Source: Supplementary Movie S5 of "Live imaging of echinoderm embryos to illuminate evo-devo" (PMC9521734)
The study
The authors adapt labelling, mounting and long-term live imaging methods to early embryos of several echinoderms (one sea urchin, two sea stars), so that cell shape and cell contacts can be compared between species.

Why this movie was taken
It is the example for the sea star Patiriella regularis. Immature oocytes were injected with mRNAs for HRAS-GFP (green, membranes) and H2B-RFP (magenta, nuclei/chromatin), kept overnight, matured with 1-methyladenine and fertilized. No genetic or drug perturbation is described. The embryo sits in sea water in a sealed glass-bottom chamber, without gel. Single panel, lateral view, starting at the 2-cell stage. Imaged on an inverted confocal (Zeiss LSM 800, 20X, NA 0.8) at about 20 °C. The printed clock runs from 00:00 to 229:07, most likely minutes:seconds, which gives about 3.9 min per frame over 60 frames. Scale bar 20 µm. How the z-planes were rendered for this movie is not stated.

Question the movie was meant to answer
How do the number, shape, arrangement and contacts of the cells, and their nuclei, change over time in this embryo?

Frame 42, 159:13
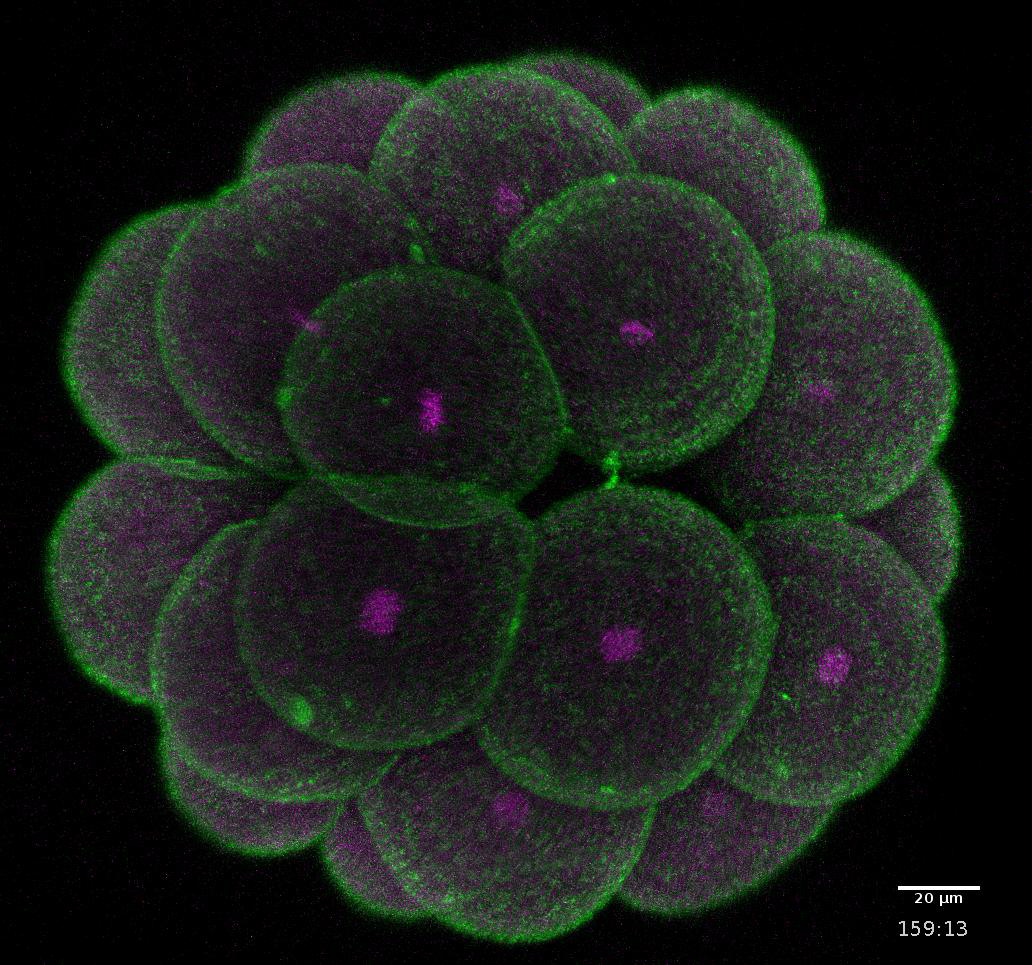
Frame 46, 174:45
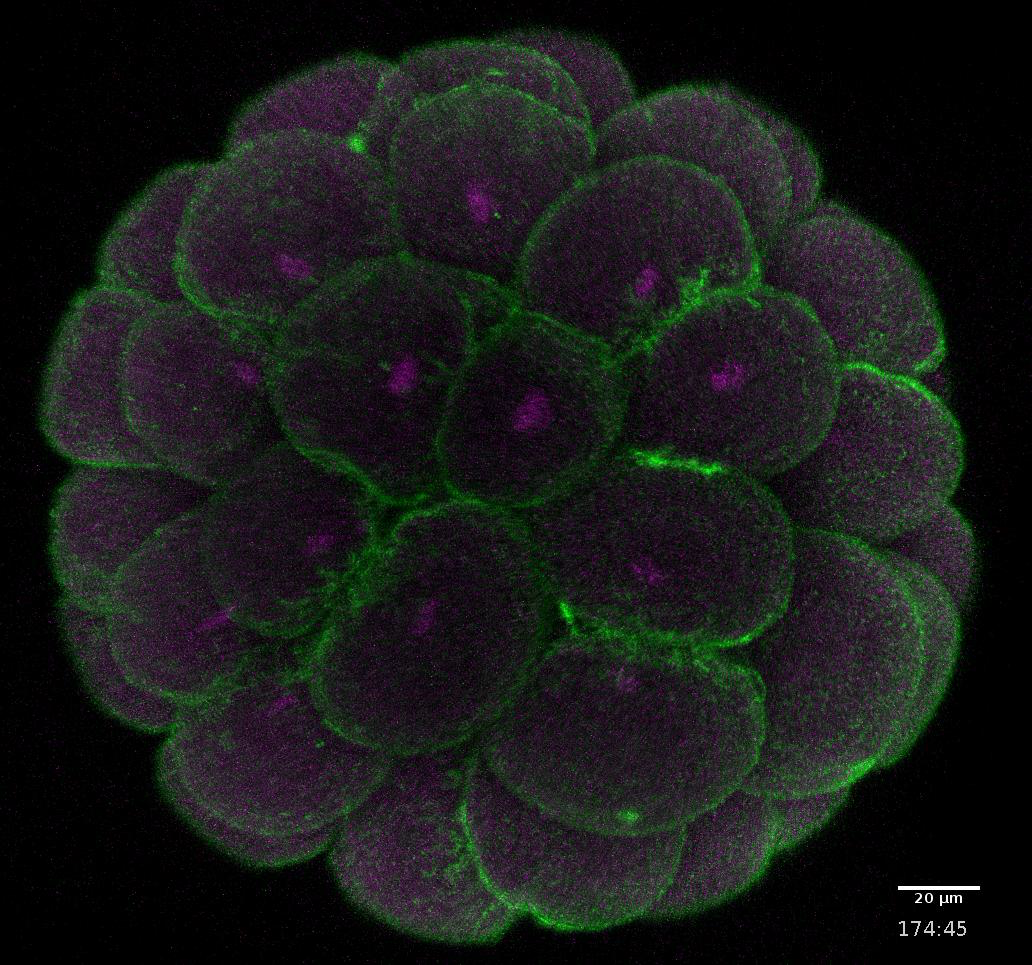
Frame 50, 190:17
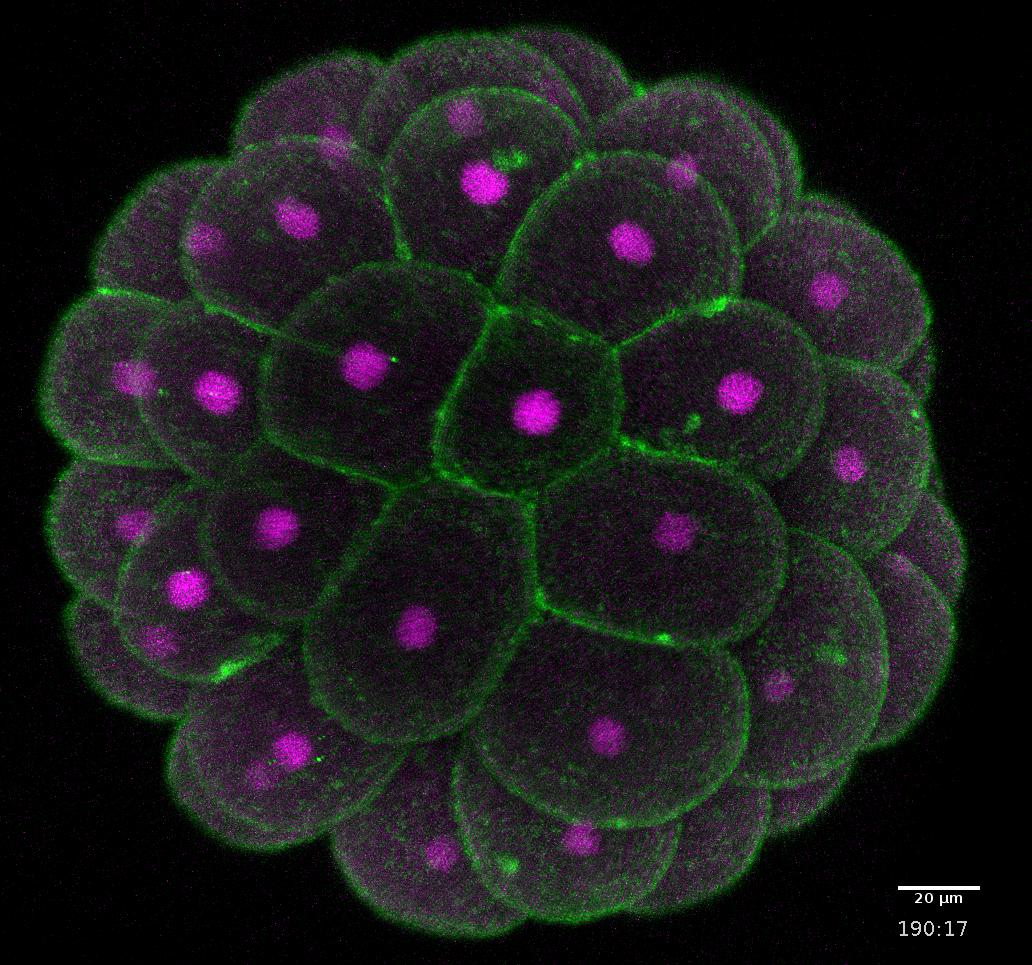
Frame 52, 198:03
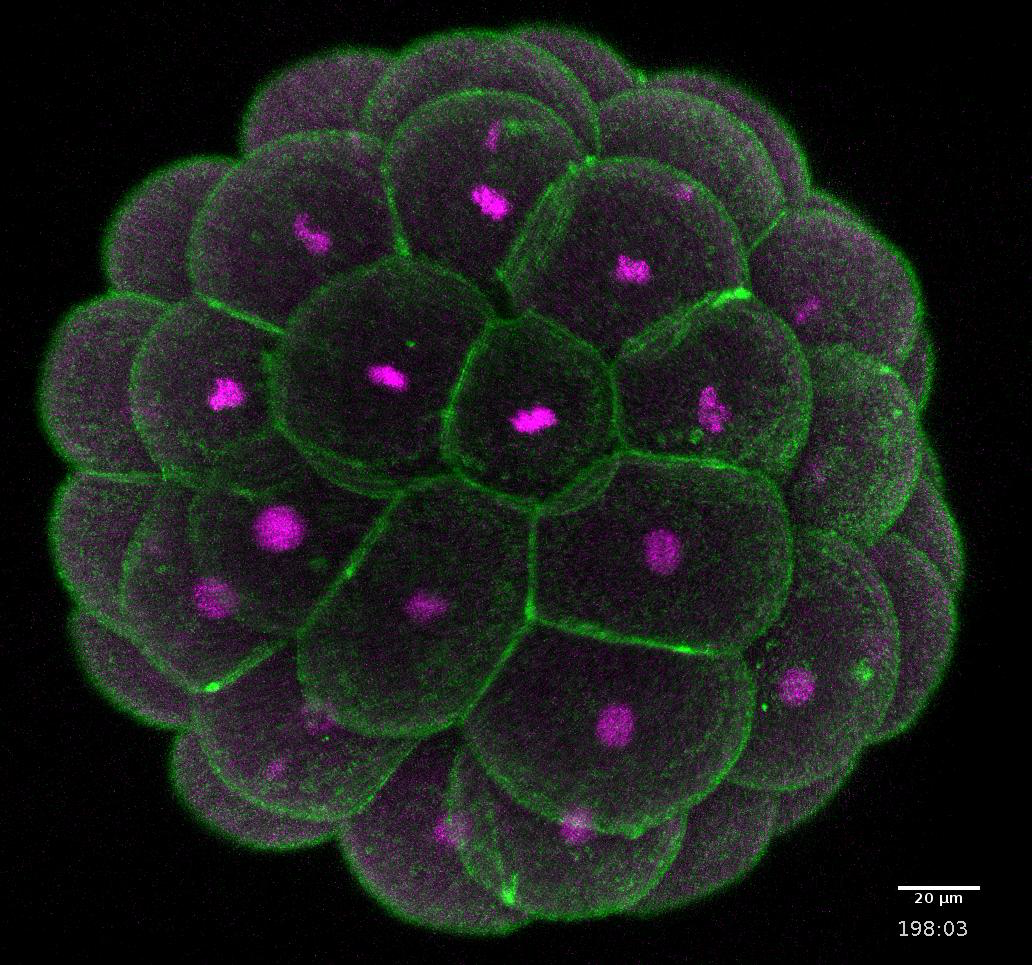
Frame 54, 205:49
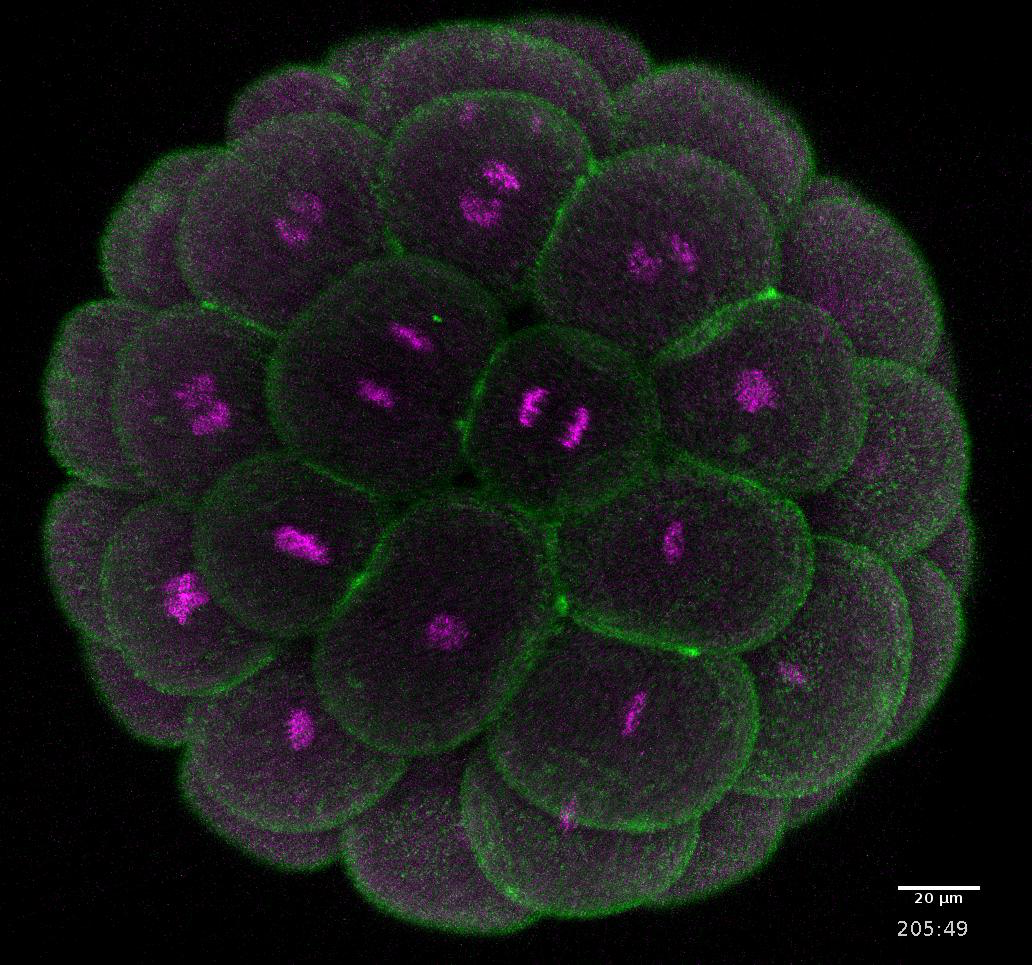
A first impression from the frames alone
The mitotic phase step largely follows the second-cleavage boundary, suggesting an inherited clock offset. Seen: at 159:13 upper facing cells have mitotic or fading chromatin while the lower nearer cells and the lower right cell keep round nuclei. At 198:03 the same split appears, with bars above and round nuclei mostly below. Several lower-left cells lose their nuclei early at 159:13, so the match is incomplete. Inference: the second division separated upper from lower lineages, so a small timing offset inherited from it could look like a travelling wave. A smooth spatial gradient or cell-size effect would predict a gradual change that ignores lineage.

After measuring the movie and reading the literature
One half of the sea star embryo divides later
In this sea star embryo most visible cells on one side of the second cleavage plane divide about one movie frame (2-4 minutes) later than those on the other side in the sixth and seventh divisions, but the lag is not yet consistent at the third division, and its cause was not tested.

A sea star embryo cleaves almost in step. The question is whether its small timing differences follow second cleavage, as an inherited clock would predict. The decisive tests, 4D lineage and volume in several embryos with finer time sampling, cannot be run on this rendered movie. The one partial test available, whether the offset exists straight after second cleavage, goes against the simple version.

The boundary is correctly identified. Both cells furrow across the image in frames 8-10 and the line persists.

The later split is real. At the sixth division 5 of 5 upper cells lose the nucleus at frame 42; below, 3 of 6 keep it to 43, one is intermediate and two drop at 42. This difference alone is not significant. At the seventh, 10 of 10 upper cells have broken down by frame 52, while 5 of 9 lower cells wait until 53. Anaphase is cleaner: 7 of 8 upper cells at 54, 7 of 8 lower at 55. The lag is 2.4-3.9 minutes.

Going back in time weakens the clock idea. One pair at the fourth division shows the same order. After the third, however, the near pair reforms its nuclei upper first and the right pair lower first. So a consistent offset was not seen directly after second cleavage.

The shape of the difference is also ambiguous. At the seventh division a step beats a vertical gradient, and 3 of 4 touching pairs across the line differ in anaphase. Yet a left-right trend improves the anaphase fit, the best linear axis is always tilted, sixth-division anaphase slightly prefers position, and apparent sisters differ in breakdown. With about two frames of spread, sampling turns a gradient into a step. The lower half has slightly larger projected area, but volume was not measured.

One P. miniata embryo behaves similarly. Its halves are near level at the third division. At the fourth, 4 of 4 upper cells have separated chromatids (axis 24-32 px) against 14-17 px in 3 of 3 lower cells. The fifth is mixed: a lower cell is split while some upper ones are not. At the sixth, 6 of 7 upper and 0 of 5 lower cells are split. Lineage and side cannot be separated, and stack order is unknown in both.

The source paper does not discuss division order. The same group reports mitotic waves at 128-512 cells in P. miniata and unequal blastomere volumes in both species. What remains is modest: a small side-linked lag before the 128-cell stage in one embryo of each of two species, cause untested.

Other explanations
1) Smooth gradient from upper left to lower right, about 0.4. For: best linear axis is 60-80 degrees in all four data sets; right-hand cells are late in both rows; about two frames of total spread make any gradient look like a step. Against: step beats y alone at the seventh division. 2) Cell size or nuclear-cytoplasmic ratio, about 0.15. For: lower half has larger projected area in 10 of 10 frames measured, ratio 1.03-1.15; PMC9380389 reports high volume variation in P. regularis at 4 cells. Against: area is not volume, the boundary estimate wobbles, and the reviewed relation is larger cell, shorter cycle, the opposite direction. 3) z-scan skew, about 0.1. For: stack order and duration are unknown and could shift cells by up to a frame. Against: it should not be absent at division 3 and present later, in either species, though cell depth also changes. 4) Temperature or light gradient across the embryo, about 0.1, not testable. Bleaching or display scaling cannot turn one round nucleus into separated chromatids.

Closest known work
Nearest: PMC11112164 (opened, passages), same group, P. miniata. It describes rounds of synchronous division and 'mitotic waves' between the 128- and 512-cell stages. Same: near-synchrony with a spread. Left as new: the order of cells before 128 cells and its relation to the second-cleavage line; the passages read give no such order. PMC9380389 (opened, most of Results and Discussion and part of Methods), same group and both sea stars, including P. regularis on the same microscope type: unequal blastomere volumes by the 4- to 16-cell stage. It measures volume, and I found nothing in it on division order. PMC10978805 (opened, passages): review naming cell size and inheritance of cycle length as causes of lost synchrony. PMC5319837, PMC2676505 and PMC5133568: search openings only. Older starfish papers outside the open collection were not searched.

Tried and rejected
Automatic nucleus detection on early frames returned cytoplasmic edges and was dropped. Tracking of the 8-cell nuclei lost the upper one at frame 21; fixed search boxes replaced it, and several right-hand readings there are box-edge values, so only those matching a visible nucleus were used. Volumes were not attempted from a single rendered view. In P. miniata one elongation value failed and was redone; elongation is still imperfect because a metaphase plate is also long, and division-6 cells were grouped by position, not tracked. The idea that the lower-left exceptions are artefacts was rejected: their nuclei fall as sharply as those above. My first draft called division 3 level and the offset persistent after second cleavage; a check made me narrow this.

